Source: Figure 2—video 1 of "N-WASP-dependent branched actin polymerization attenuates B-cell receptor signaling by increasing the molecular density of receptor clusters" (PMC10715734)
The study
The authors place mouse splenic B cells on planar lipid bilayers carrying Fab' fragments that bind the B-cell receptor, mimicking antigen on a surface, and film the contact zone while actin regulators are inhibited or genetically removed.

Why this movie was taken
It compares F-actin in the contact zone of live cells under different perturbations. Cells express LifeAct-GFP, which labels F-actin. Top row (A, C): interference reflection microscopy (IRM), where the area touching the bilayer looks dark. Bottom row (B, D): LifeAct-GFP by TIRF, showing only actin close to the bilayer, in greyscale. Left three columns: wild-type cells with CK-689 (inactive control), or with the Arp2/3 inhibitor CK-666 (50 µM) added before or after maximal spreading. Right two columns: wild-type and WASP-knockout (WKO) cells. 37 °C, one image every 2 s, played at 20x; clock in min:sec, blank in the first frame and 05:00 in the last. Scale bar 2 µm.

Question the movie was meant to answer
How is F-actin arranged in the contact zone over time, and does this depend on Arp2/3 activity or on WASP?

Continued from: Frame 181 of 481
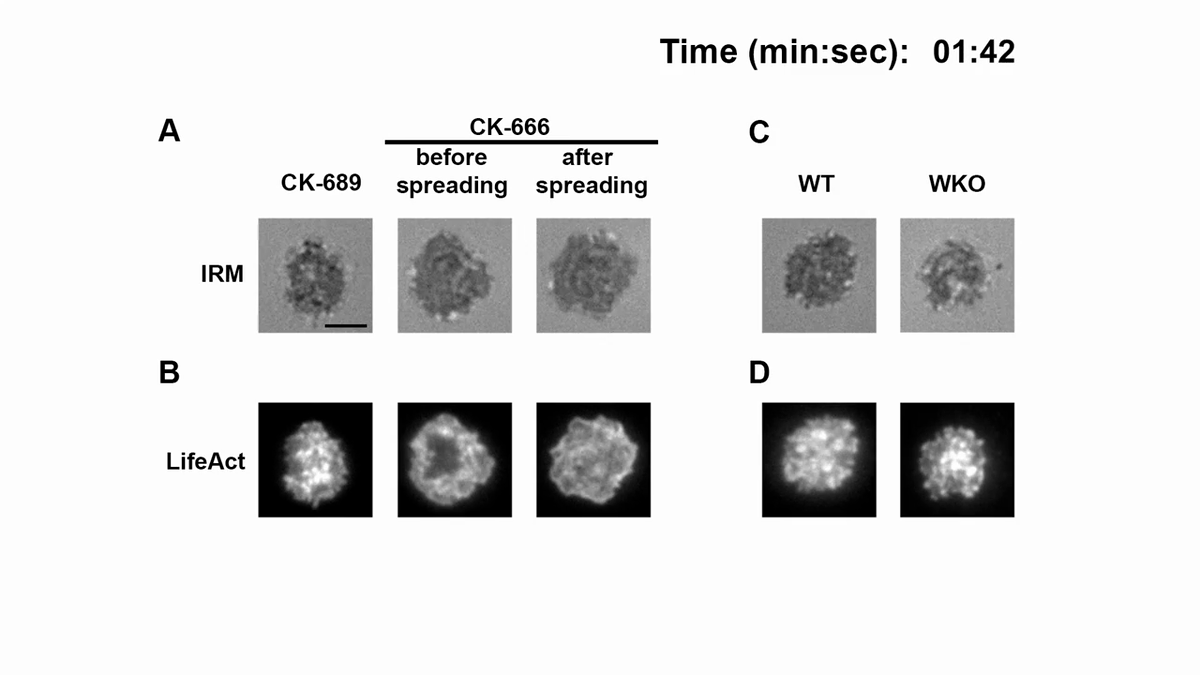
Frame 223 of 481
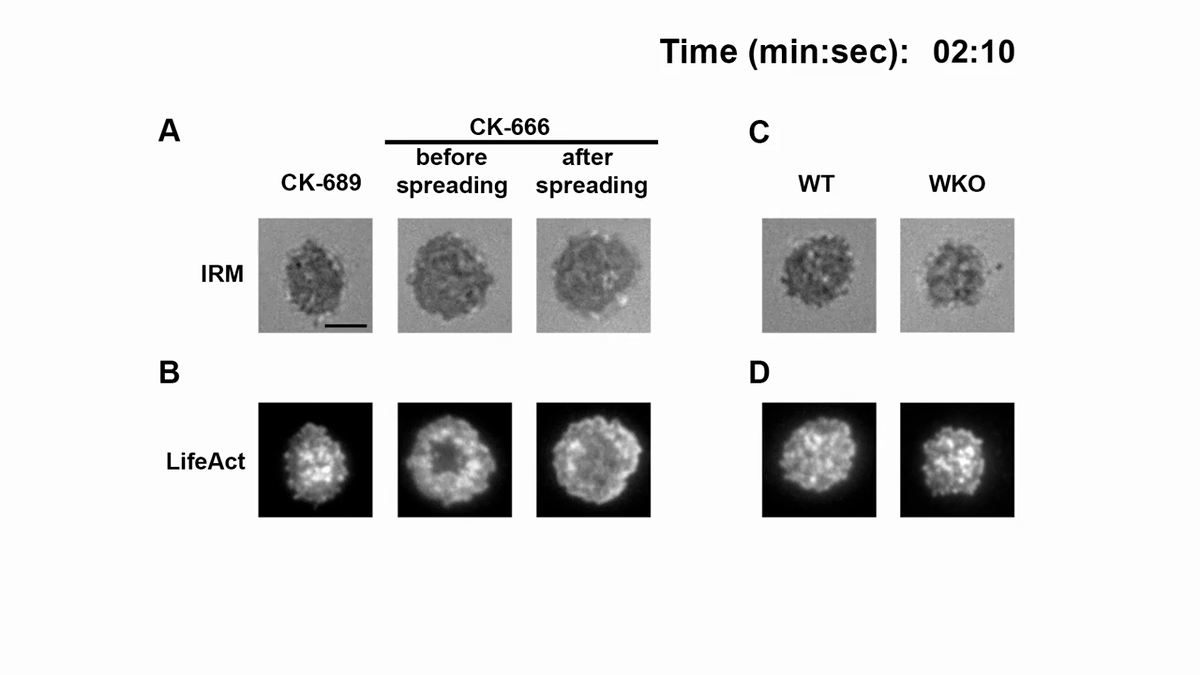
The two CK-666 B cells are converging on one actin layout, a peripheral ring around an actin-poor middle. In the pretreated cell, outward creep stops while the belt thickens inward, so its hole shrinks and sits more centrally as the outline rounds up. In the "after spreading" cell, the interior mesh fades and the rim broadens into a belt, mostly after 01:56. With Arp2/3 blocked, remaining filaments, perhaps formin-nucleated, probably build up near the edge and drift inward without renewed central foci. Neither contact contracts clearly. Bright IRM spots on one flank of the "after spreading" cell may mark local lifting, though uneven brightening of its IRM background makes this less certain.

The CK-689 cell keeps a compact, focus-filled contact but narrows little further; a small lobe at one end briefly forms an actin rim, then fades, so protrusion continues locally. The WT cell now begins to contract, losing about a tenth of its area as its foci become finer and more even.

The WKO cell contracts to a similar degree, while its central cluster disperses and the pale notch beneath it closes, so that lifting was transient. Contraction thus proceeds without WASP.

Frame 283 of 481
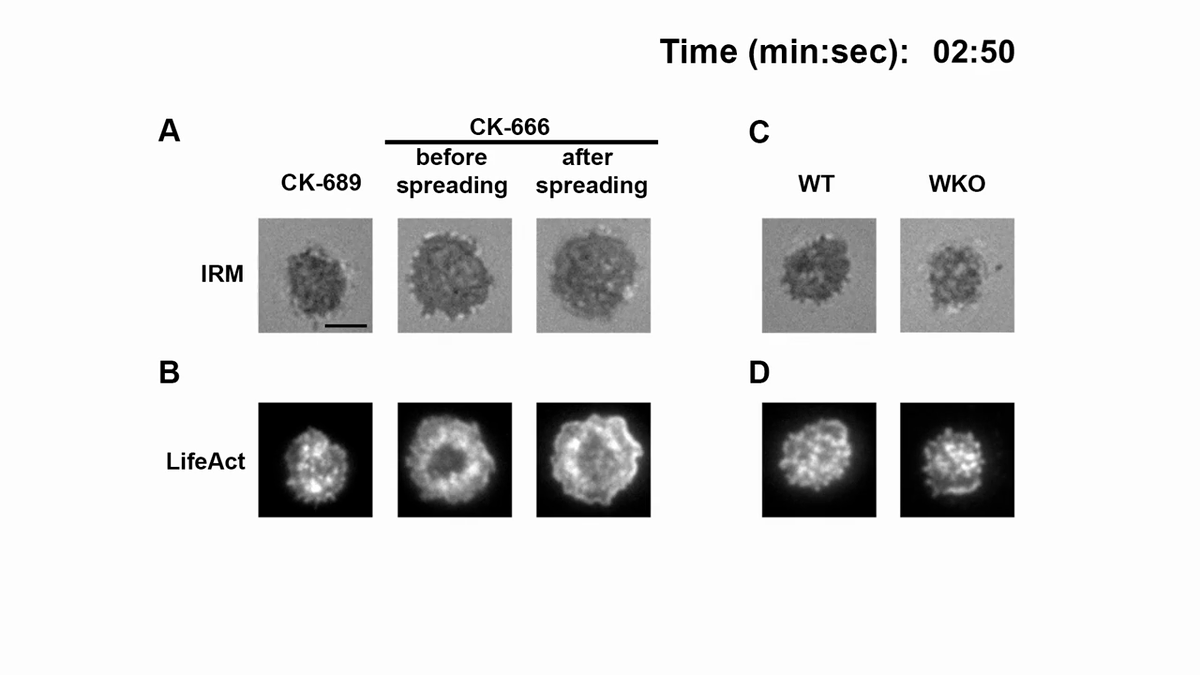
The B cells with working Arp2/3 keep renewing interior foci in compact contacts, while both CK-666 cells hold F-actin in peripheral belts. The CK-689 cell absorbs its small lobe, and its foci rearrange without being lost, implying continued nucleation. Bright IRM fringes beside one flank suggest membrane hovering next to the adhered area.

The CK-666-pretreated cell's actin hole stops shrinking, which weakens my idea of steady inward drift; assembly and disassembly may now balance. The "after spreading" cell resumes spreading, gaining about a tenth: its rim brightens on one flank, fades, then returns as a scalloped edge outside a broader inner belt. Its edge therefore still advances, through formins or residual Arp2/3, but it gathers no central foci. The uneven IRM background around this cell peaks near 02:16 and passes by about 02:45. A second addition to the dish could explain this, which keeps the drug timing I inferred provisional.

The WT cell narrows by a few per cent and forms a small curved actin edge at one corner. The WKO cell also narrows overall, yet makes an actin arc beyond its foci by 02:50, over IRM that stays pale at that edge, probably a fresh, loosely attached protrusion. WASP is thus not essential for local edge assembly.

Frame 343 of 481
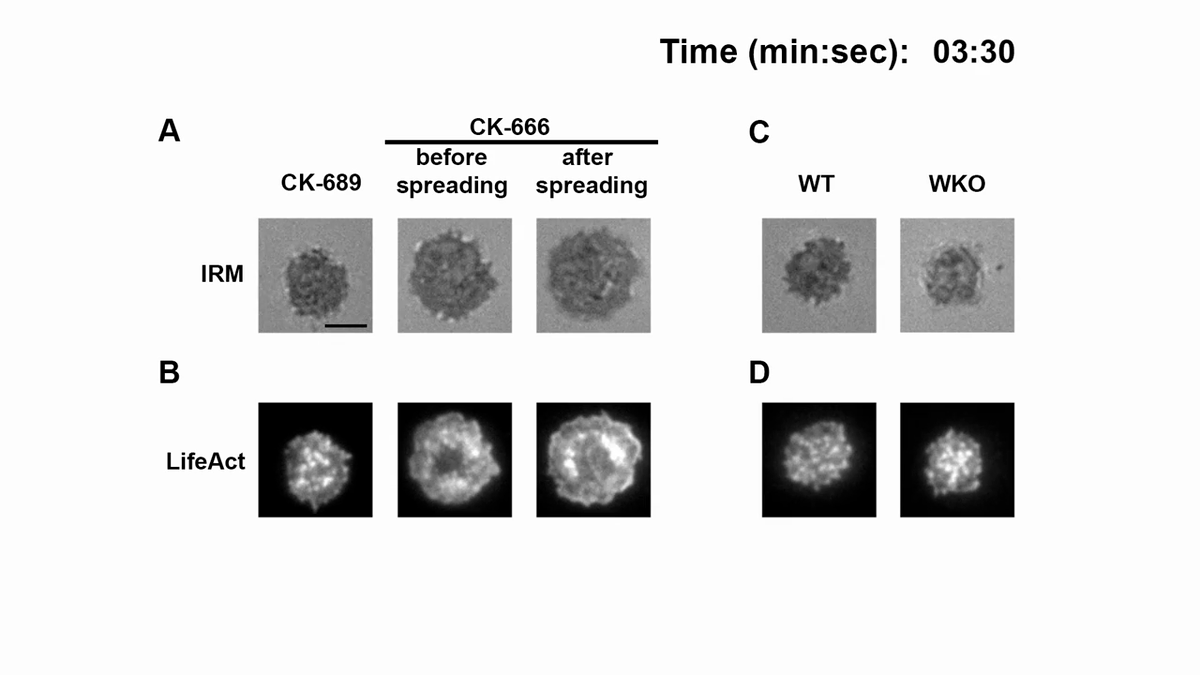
The B cell given CK-666 after spreading is redistributing F-actin within its belt while its contact widens a little more. Its rim is thin and almost continuous at 03:10. From about 03:16 coarse bright patches then build up along the belt's inner border, around a still dim middle. Inward flow that stalls there, perhaps with myosin bundling, could produce this, as could local formin assembly. These patches qualify my view that it gathers no interior actin, but they are coarser than the foci in uninhibited cells and do not reach the centre. The pretreated cell's actin hole shrinks again, so its balance was temporary, and the cell pushes out a small pointed lobe on one flank, so its edge can still protrude locally.

The WKO cell's actin arc persists until about 03:20 and is absorbed by 03:26, leaving a narrower contact with foci crowded centrally. Its footprint stays as dark as before, so the cell retracts a failed protrusion without losing adhesion. The WT cell also loses its curved edge and contracts further, by about 14%, with foci throughout. The CK-689 cell keeps rearranging its foci.

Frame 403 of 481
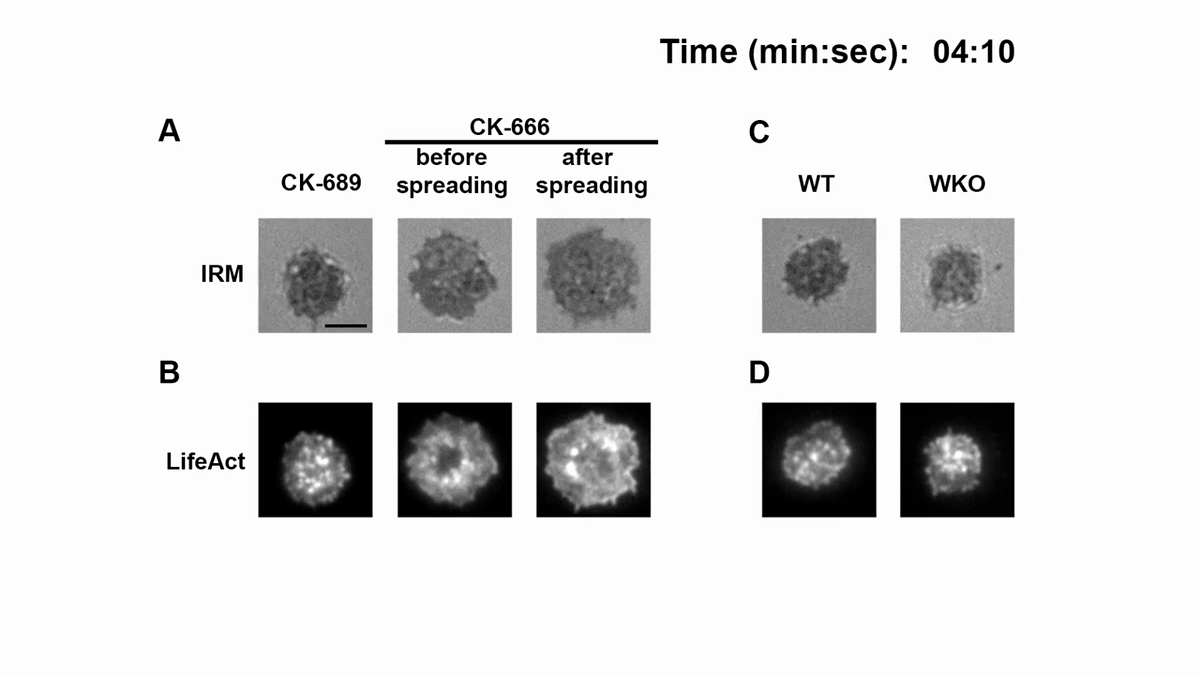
Both CK-666 B cells keep remodelling actin at the edge and within the belt without contracting, so blocked branching has not frozen their cytoskeleton. In the "after spreading" cell, F-actin brightens along one flank as a smooth rim by about 03:50, then that rim breaks into a ragged, spiky border by 04:10. Formin-built filaments or residual Arp2/3 could drive this cycle. Its coarse inner patches fade and fragment, apart from a persistent bright pair on one side, so they were not building toward central foci. The pretreated cell largely loses its pointed lobe, and F-actin gathers more evenly around a clearly smaller hole, which supports slow inward movement or new assembly at the inner border.

The CK-689 cell keeps its area and renews its foci, suggesting that contraction has plateaued. The WT cell's foci partly give way to short, curved bands, with little change in area. The WKO cell stays compact with central foci over a steadily dark IRM footprint, ringed by fringes where membrane hovers just outside. Foci, contraction and close adhesion can therefore coexist without WASP.

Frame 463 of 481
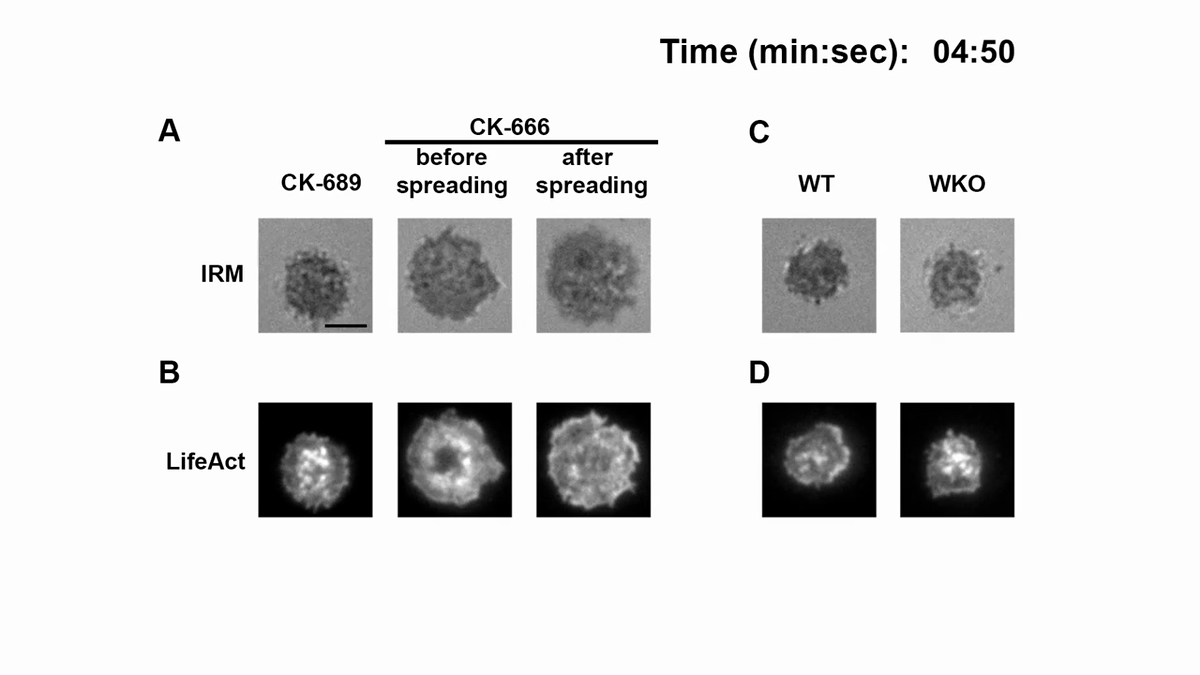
The B cells still switch actin between edge and interior, and the two groups are less cleanly separated than I described. The WT cell's interior foci and bands dim around 04:20, partly recover by 04:34, and by 04:50 thin F-actin edges the contact, brightest on one flank, around a few remaining central foci. Its area falls slightly and bright IRM fringes appear along one margin, so membrane is probably lifting there as the cell retracts; the rim does not mark renewed spreading. Peripheral enrichment is therefore not unique to Arp2/3 inhibition. The CK-689 cell instead gathers foci centrally without clear area loss.

The CK-666 cells stay wide but no longer share one layout. The pretreated cell keeps its hole, brightens the actin around it and pushes its pointed lobe out again. The "after spreading" cell loses its persistent bright pair by 04:30, and a fine mesh fills much of its dim middle within a thin rim. Formins or residual Arp2/3 could sustain this, but central foci do not gather.

The WKO cell extends an actin-edged lobe around 04:30–04:42 while keeping its central cluster, so protrusion and foci can coexist without WASP.

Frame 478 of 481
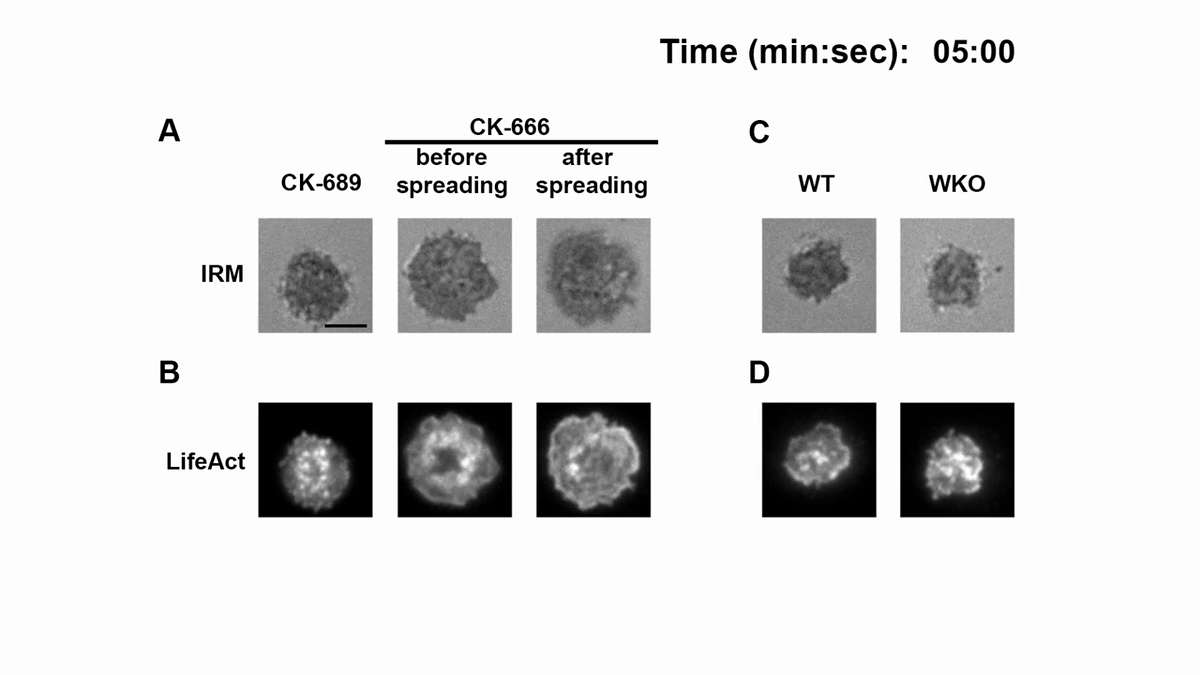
The B cells end the movie still remodelling actin without a matching change in contact area. In the "after spreading" CK-666 cell, the ragged border smooths into a lobed rim, and by 04:58 long, curved bands and a few coarse patches on one side replace part of the fine mesh. Linear filaments, perhaps formin-built and bundled by myosin, could produce such arcs. The pretreated cell's pointed lobe blunts by 05:00, and its actin patches stay around the hole rather than filling it.

The CK-689 cell keeps many interior foci. The WT cell brightens a few foci inside its persistent rim without widening. The WKO cell loses much of its actin-edged border while its foci spread across a compact contact.

With one cell per condition, the movie supports a role for Arp2/3 in interior foci and contraction, while peripheral actin can persist under CK-666. WASP loss largely spares the foci, perhaps because N-WASP compensates. In earlier work, WASP-knockout B cells spread less but contracted, whereas N-WASP loss delayed contraction (PMC3818172).

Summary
B cells engage the Fab' bilayer through their BCRs. From other work, BCR signalling activates WASP-family proteins and Arp2/3, so branched actin pushes the contact outward before it contracts. Here all five cells touch down through separate F-actin puncta or small patches by 00:04, then merge them into continuous adhesion by about 00:26. The "after spreading" cell, probably still uninhibited, forms a bright rim, while the CK-666-pretreated cell lags, small and dim, but never stops growing. Between about 00:40 and 01:20 the CK-689, WT and WKO cells shift F-actin into interior foci. All three contract: CK-689 from about 01:00, losing a fifth of its peak area, and WT and WKO mostly after 01:40, each losing about a third. The pretreated cell spreads until about 01:45 and encloses an actin-poor hole that shrinks later. The "after spreading" cell, probably inhibited around 00:42, stays wide and even widens after 02:10, with changing rims, belts, meshes and coarse patches. Actin keeps remodelling in all cells until 05:00.

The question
The movie answers partly. F-actin organisation appears to depend on Arp2/3: at 01:18 and 03:30 (frames 145, 343) the CK-689, WT and WKO cells hold interior foci, while both CK-666 cells keep F-actin peripheral. Contact size separates the groups only later: at 01:18 WT is still larger than the pretreated cell, but by 03:30 both CK-666 cells are the widest. The loss of foci matches CK-666 replacing foci with fibres in other primary B cells (PMC6917489). Pretreatment may slow early spreading (frame 67, 00:26), but WKO is then only slightly larger. The separation is imperfect, because the WT cell has a rim at 05:00 and the "after spreading" cell forms coarse inner patches (frames 343, 478). WASP is not essential for foci or contraction, perhaps because N-WASP compensates, but subtler defects cannot be excluded. Each condition has one cell and myosin, formins and BCRs are unlabelled. Drug addition is unmarked: focus jumps at 00:42, but a second optical disturbance near 02:16 leaves the timing uncertain.

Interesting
1. The CK-666-pretreated cell spreads slowly but ends with a contact about 1.7 times the CK-689 area. Arp2/3 may set spreading speed, with failed contraction allowing the final size. I am moderately confident in the observation and less so in the cause; on immobilised anti-Ig, CK-666 instead reduced spreading of a B-cell line (PMC10705906). Measuring area over time in many cells, with myosin or formin inhibitors, would test it.

2. Its actin-poor hole remains adhered, dark in IRM, to 05:00. BCR–Fab' bonds may hold membrane there without dense cortex. In a companion movie of apparently the same cell, labelled Fab' fills the hole at least as strongly as the surrounding belt, which supports this but does not prove bonding. Imaging BCR mobility and a membrane marker, and weakening the Fab'–BCR bond, would test it.

3. The "after spreading" cell widens by about a fifth after 02:00, when WT and WKO cells are contracting. With contraction lost, formins or residual Arp2/3 may let the edge keep advancing. The widening is clear, but the cause is a guess, and the disturbance near 02:16 could contribute. Formin inhibition with CK-666, and mock additions at a marked time, would test it.

